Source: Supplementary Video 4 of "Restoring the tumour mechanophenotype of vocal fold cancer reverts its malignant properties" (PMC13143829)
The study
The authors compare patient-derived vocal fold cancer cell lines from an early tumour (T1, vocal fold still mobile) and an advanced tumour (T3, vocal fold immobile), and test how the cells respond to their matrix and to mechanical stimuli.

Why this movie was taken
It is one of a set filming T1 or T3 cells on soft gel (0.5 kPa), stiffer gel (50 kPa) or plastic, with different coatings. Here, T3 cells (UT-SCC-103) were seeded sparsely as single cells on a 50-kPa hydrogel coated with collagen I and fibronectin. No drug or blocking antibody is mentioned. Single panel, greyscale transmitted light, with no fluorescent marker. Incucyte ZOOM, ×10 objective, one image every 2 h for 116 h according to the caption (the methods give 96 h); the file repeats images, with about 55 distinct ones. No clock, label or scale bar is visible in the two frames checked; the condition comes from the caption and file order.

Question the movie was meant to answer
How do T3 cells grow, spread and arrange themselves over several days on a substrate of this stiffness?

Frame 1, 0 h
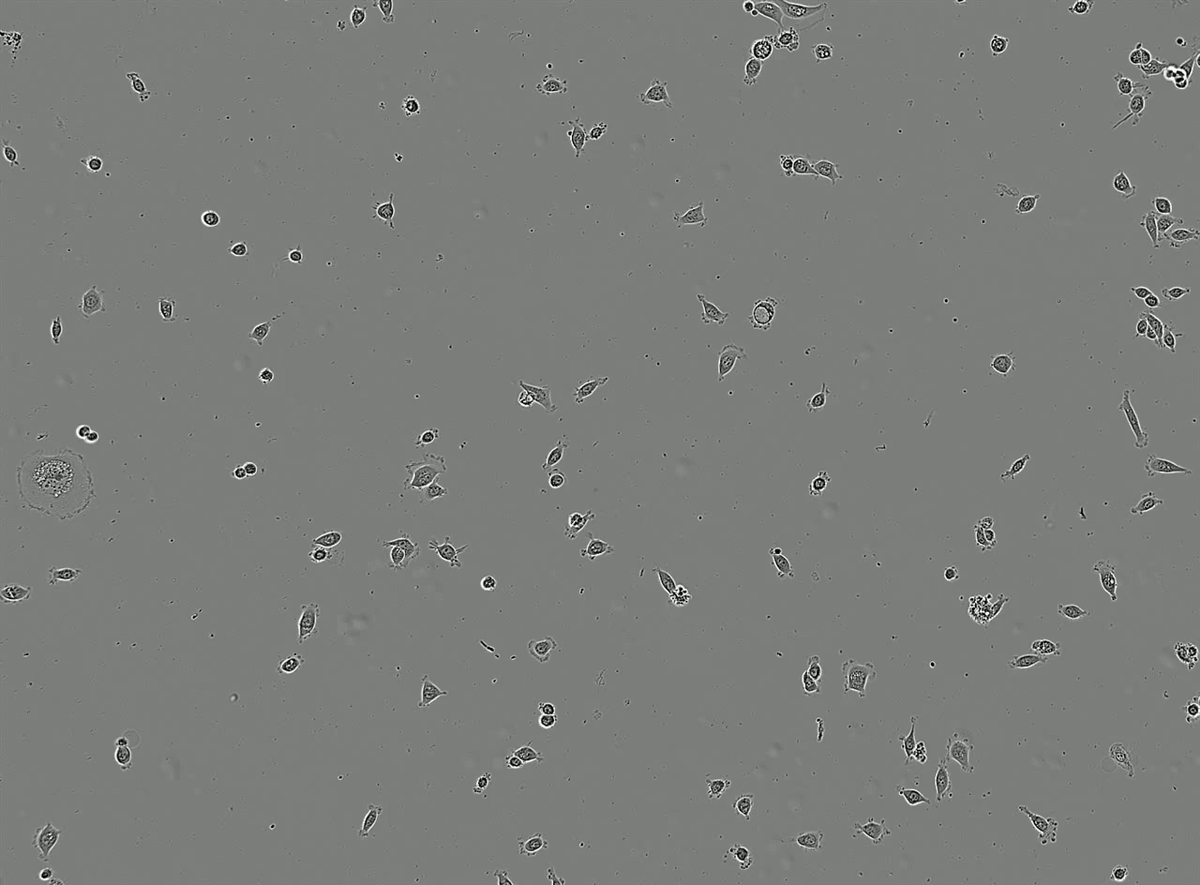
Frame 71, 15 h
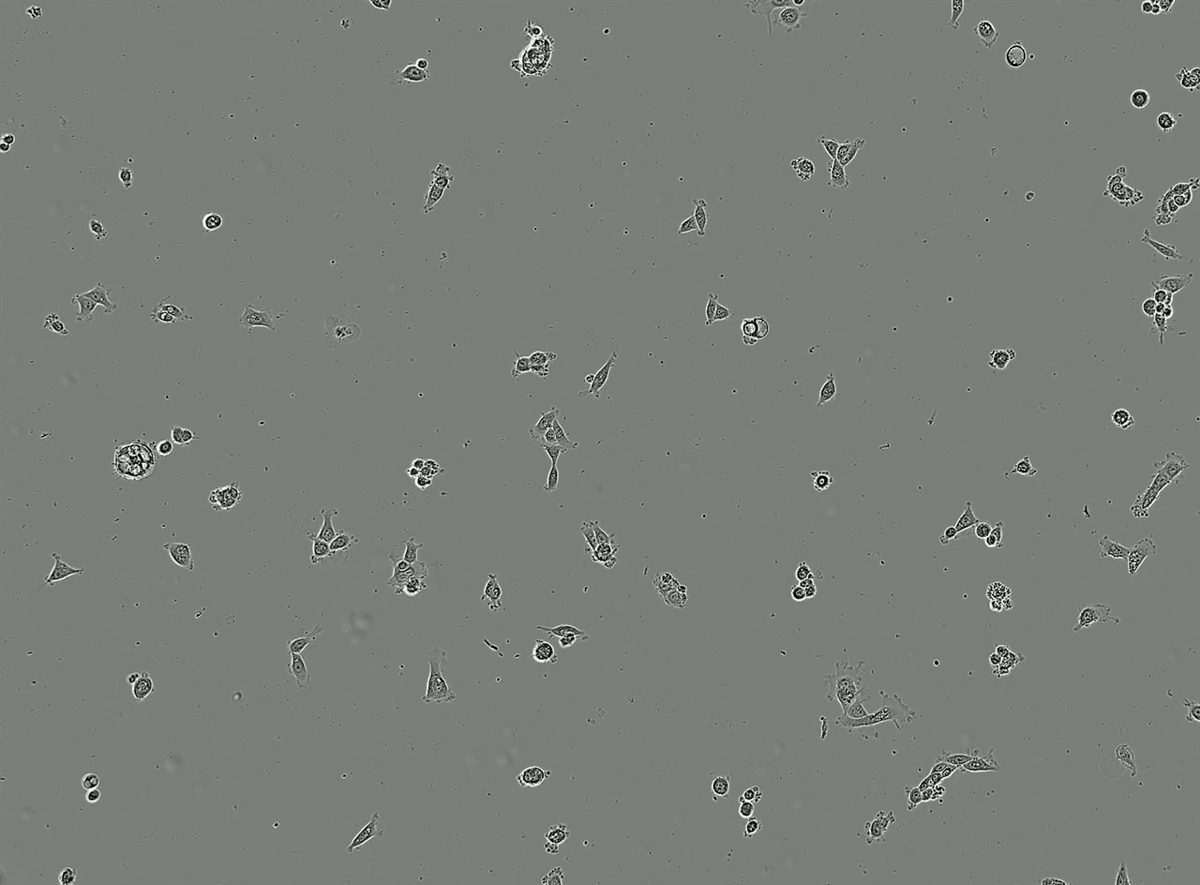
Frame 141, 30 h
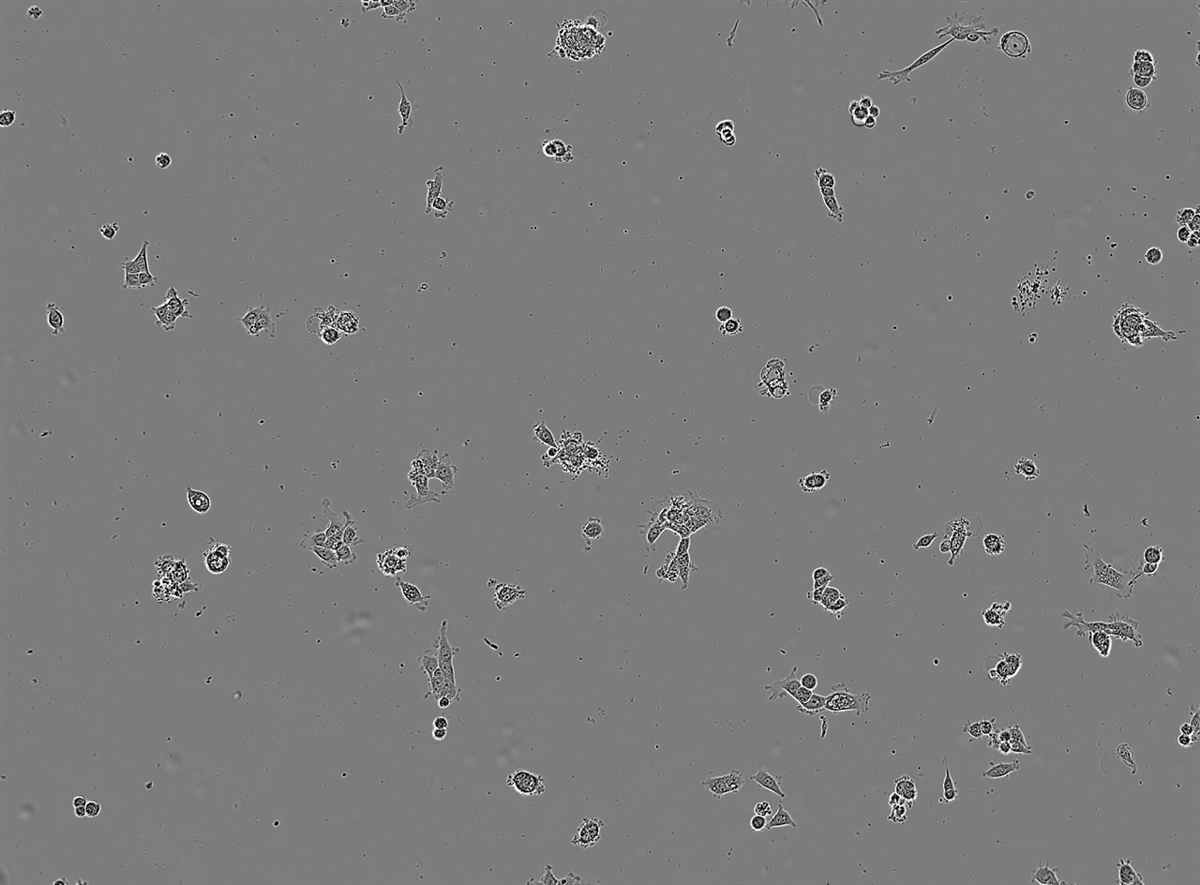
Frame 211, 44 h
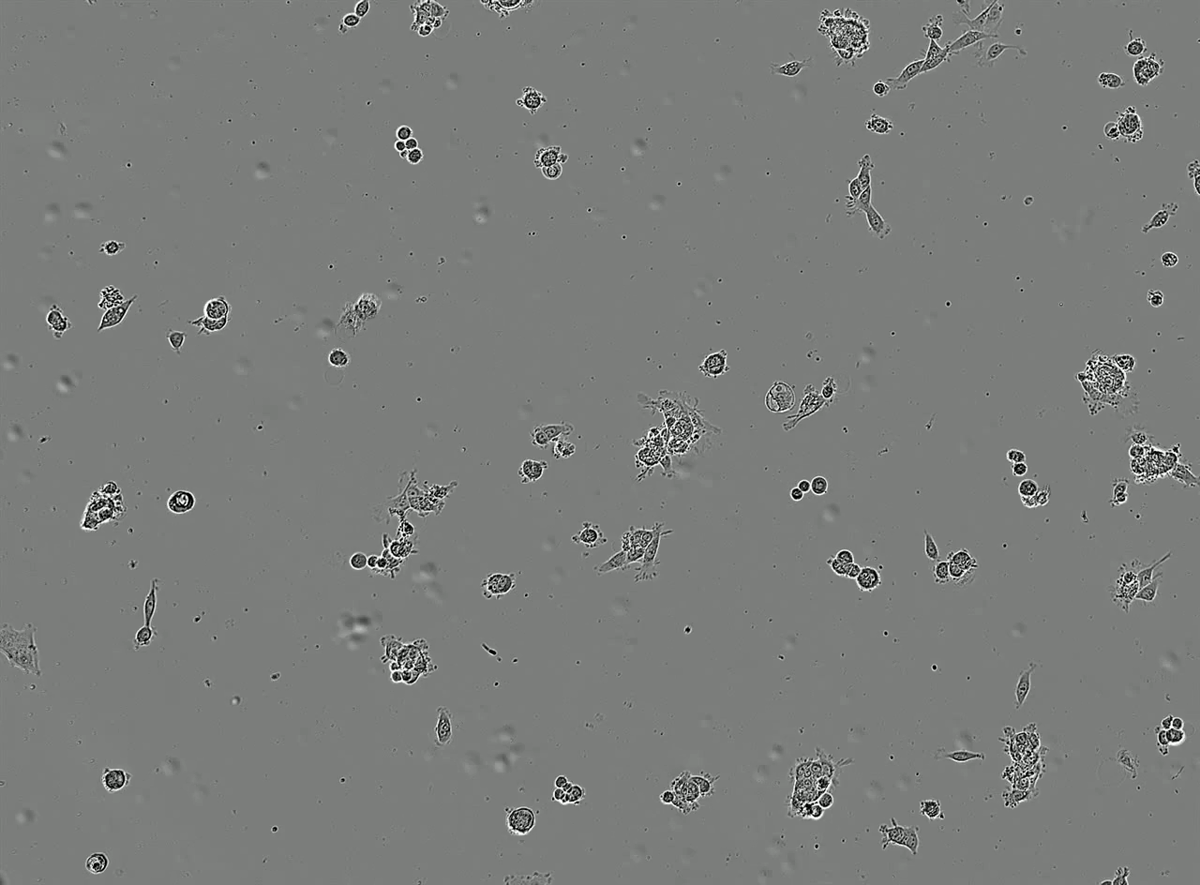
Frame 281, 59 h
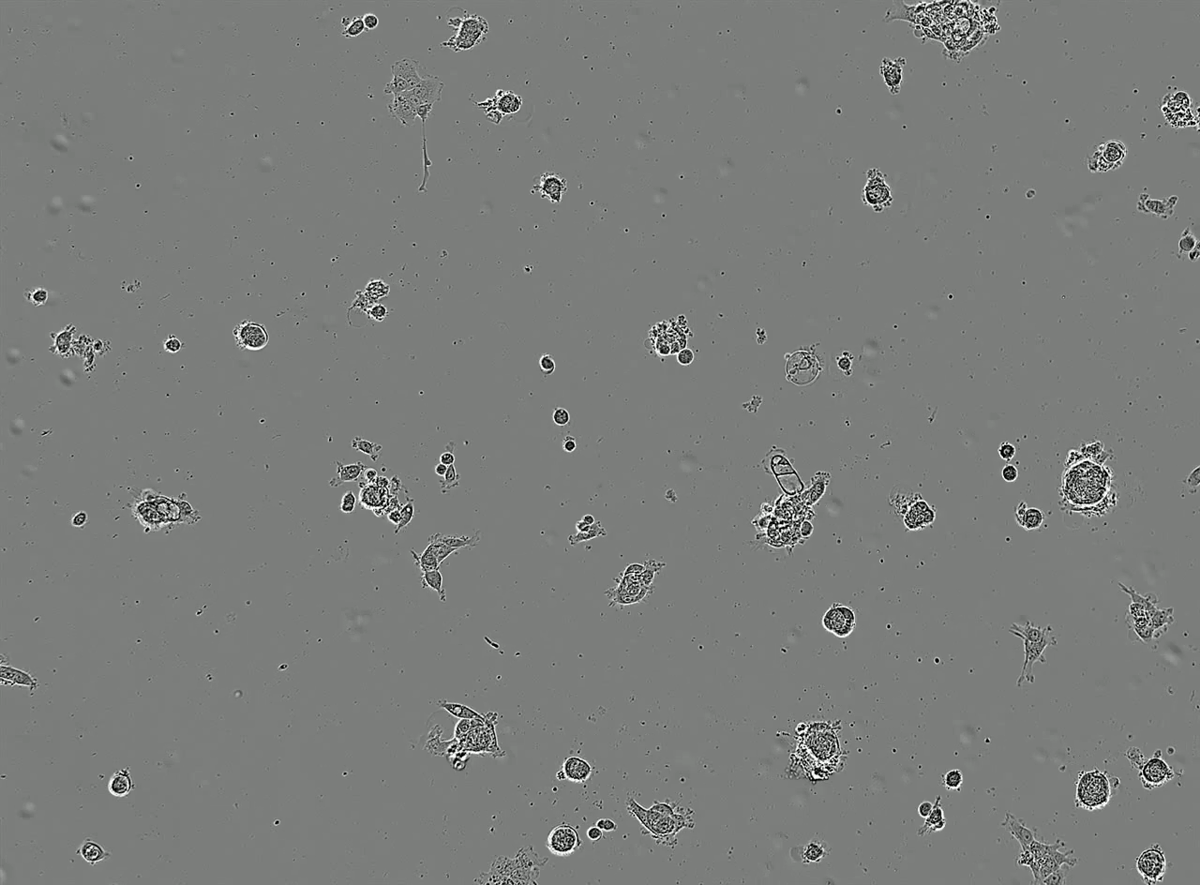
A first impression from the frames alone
A cell that never visibly spreads appears to divide and stay put for more than two days. Seen: one compact, refractile cell is present at almost the same place in every sheet from 0 to 20 h. Two round bodies sit there at 23 h, and a round doublet stays nearby to about 56 h, with a third small body at 26 and 44 h. No broad lamella appears in these images. Established: proliferation of normal epithelial cells usually depends on spreading and anchorage, and carcinoma cells often escape this. Inference: some T3 cells may proliferate without stable spreading even on a stiff integrin ligand, then stall as a round pair. The notes describe only a division in which a spread cell rounds up and its daughters re-flatten.

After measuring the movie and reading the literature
A rounded cancer cell divides without visibly flattening
On a stiff collagen and fibronectin gel, one of 24 advanced-tumour cells that started compact stayed rounded and nearly still for about 22 hours and then divided; its still-rounded daughters probably divided again before a moving cell cluster swept them away.

What cannot be tested comes first: there is no nuclear, cell-cycle or adhesion marker, and images are nominally 2 h apart. Division is inferred from shape, and brief spreading between images cannot be excluded.

What is seen is clear. The file holds 56 distinct images. After registration on debris, one T3 cell sits near x 815, y 483 as a compact body fringed with blebs for eleven images, with no lamella. Its outline is 327-507 px against frame medians of 432-669 px. Its dark core rises from about 100 to 174 px, then it becomes two matched halves at nominal 22 h. The nearest other object is about 75 px away. This is very probably a division of a rounded cell.

The daughters do not flatten. At nominal 42 h the left one becomes two small bodies, and at 44 h the right one is two-lobed. The left body's area, 143 px, is shared as 81 and 76. I think both divided (about 70%). Against this, four bodies are never resolved in one image, two are counted again by i26, and a cell on the soft gel shows that a two-body look can revert within one image. A migrating cluster then reaches the site and the bodies are taken up or carried off. 'Stalled as a round pair' is not supported.

It is uncommon here. Of 24 compact starts, only this one was seen to stay rounded in place until it divided. Two others divided round by about i2, a neighbour kept short protrusions, and many elongated or left view. In T3 on 0.5 kPa, 30 compact tracks gave two clear late in-place splits, neither a strict match because one began as a doublet and one began elongated; two more split by i2, two were ambiguous, and most did not divide or died. T1 cells on 50 kPa show flat cells rounding for about one image and re-flattening, a positive control for seeing spreading. The T1 0.5-kPa tracks shown had no clear split. These numbers support no T1-T3 or stiffness comparison.

The paper plots confluence and pictures rounded T3 cells and compact balls, but I found no such lineage. The principle is published: mPanc96 grows on stiff and soft gels without appreciable spreading, rounded HCT-8 cells proliferate at every stiffness tested, and even non-transformed cycling cells can proceed unspread. The cell keeps its place and is probably attached, so anchorage independence is not shown; gel defects and mechanism are untested. What is new is one followed example in this line.

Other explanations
1. Second body migrated in: about 2%. Nearest object about 75 px away; halves matched.
2. Apoptotic fragmentation: about 3%. Dying cells on 0.5 kPa break into granular debris; these bodies stay intact and grow. A small extra body at i22 (56 px) may be debris.
3. Brief spreading between images: about 10%; cannot be excluded at 2 h sampling.
4. The second round is pulling apart and re-compaction, or only one daughter divided: about 30%. Supported by reversible two-body appearances; opposed by small daughter sizes and timing.
5. Local gel or coating defect prevented spreading: about 15%, untestable. It would explain why this cell is 1 of 24.

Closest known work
Nearest: PMC2944843 (opened by passages). 'Rigidity-independent' cancer lines grow equally on soft and stiff ECM gels, and mPanc96 does not spread appreciably on either. Same: carcinoma growth without spreading on stiff gels. Differs: population counts, pancreatic line, no lineage.
PMC3511581 (opened by passages): HCT-8 R cells stay rounded at every stiffness tested and remain proliferative. Differs: colon cells after a week-long transition.
PMC3535415 (opened by passages): cycling cells, including non-transformed GE-beta-1, proceed without spreading or focal adhesions given enough MAPK activity; differs in drug-induced rounding, and weakens any cancer-specific claim.
PMC3741384 (abstract only): cycles in suspension with uncompleted cytokinesis give multilobular cells, which could also explain re-compacted pairs.
Left as new: one image-by-image example in a vocal fold cancer line.

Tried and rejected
Migration-in and apoptotic fragments were tested and judged unlikely. The jump at i11 is a stage shift. Template matching on one debris mark failed in some images and was replaced by whole-field speck registration. Watershed body counts are unreliable for pressed-together pairs: the visible pair at i11 and i14-i15 counts as one body. Automatic tracks include debris, creases and flat-cell nuclei, so strips were classified by eye. My earlier statement that several compact cells on 0.5 kPa divide in place was too strong; all 30 tracks were enlarged and the count narrowed. The neighbour at 1015,467 was rejected as a strict second case. No division rates are claimed.

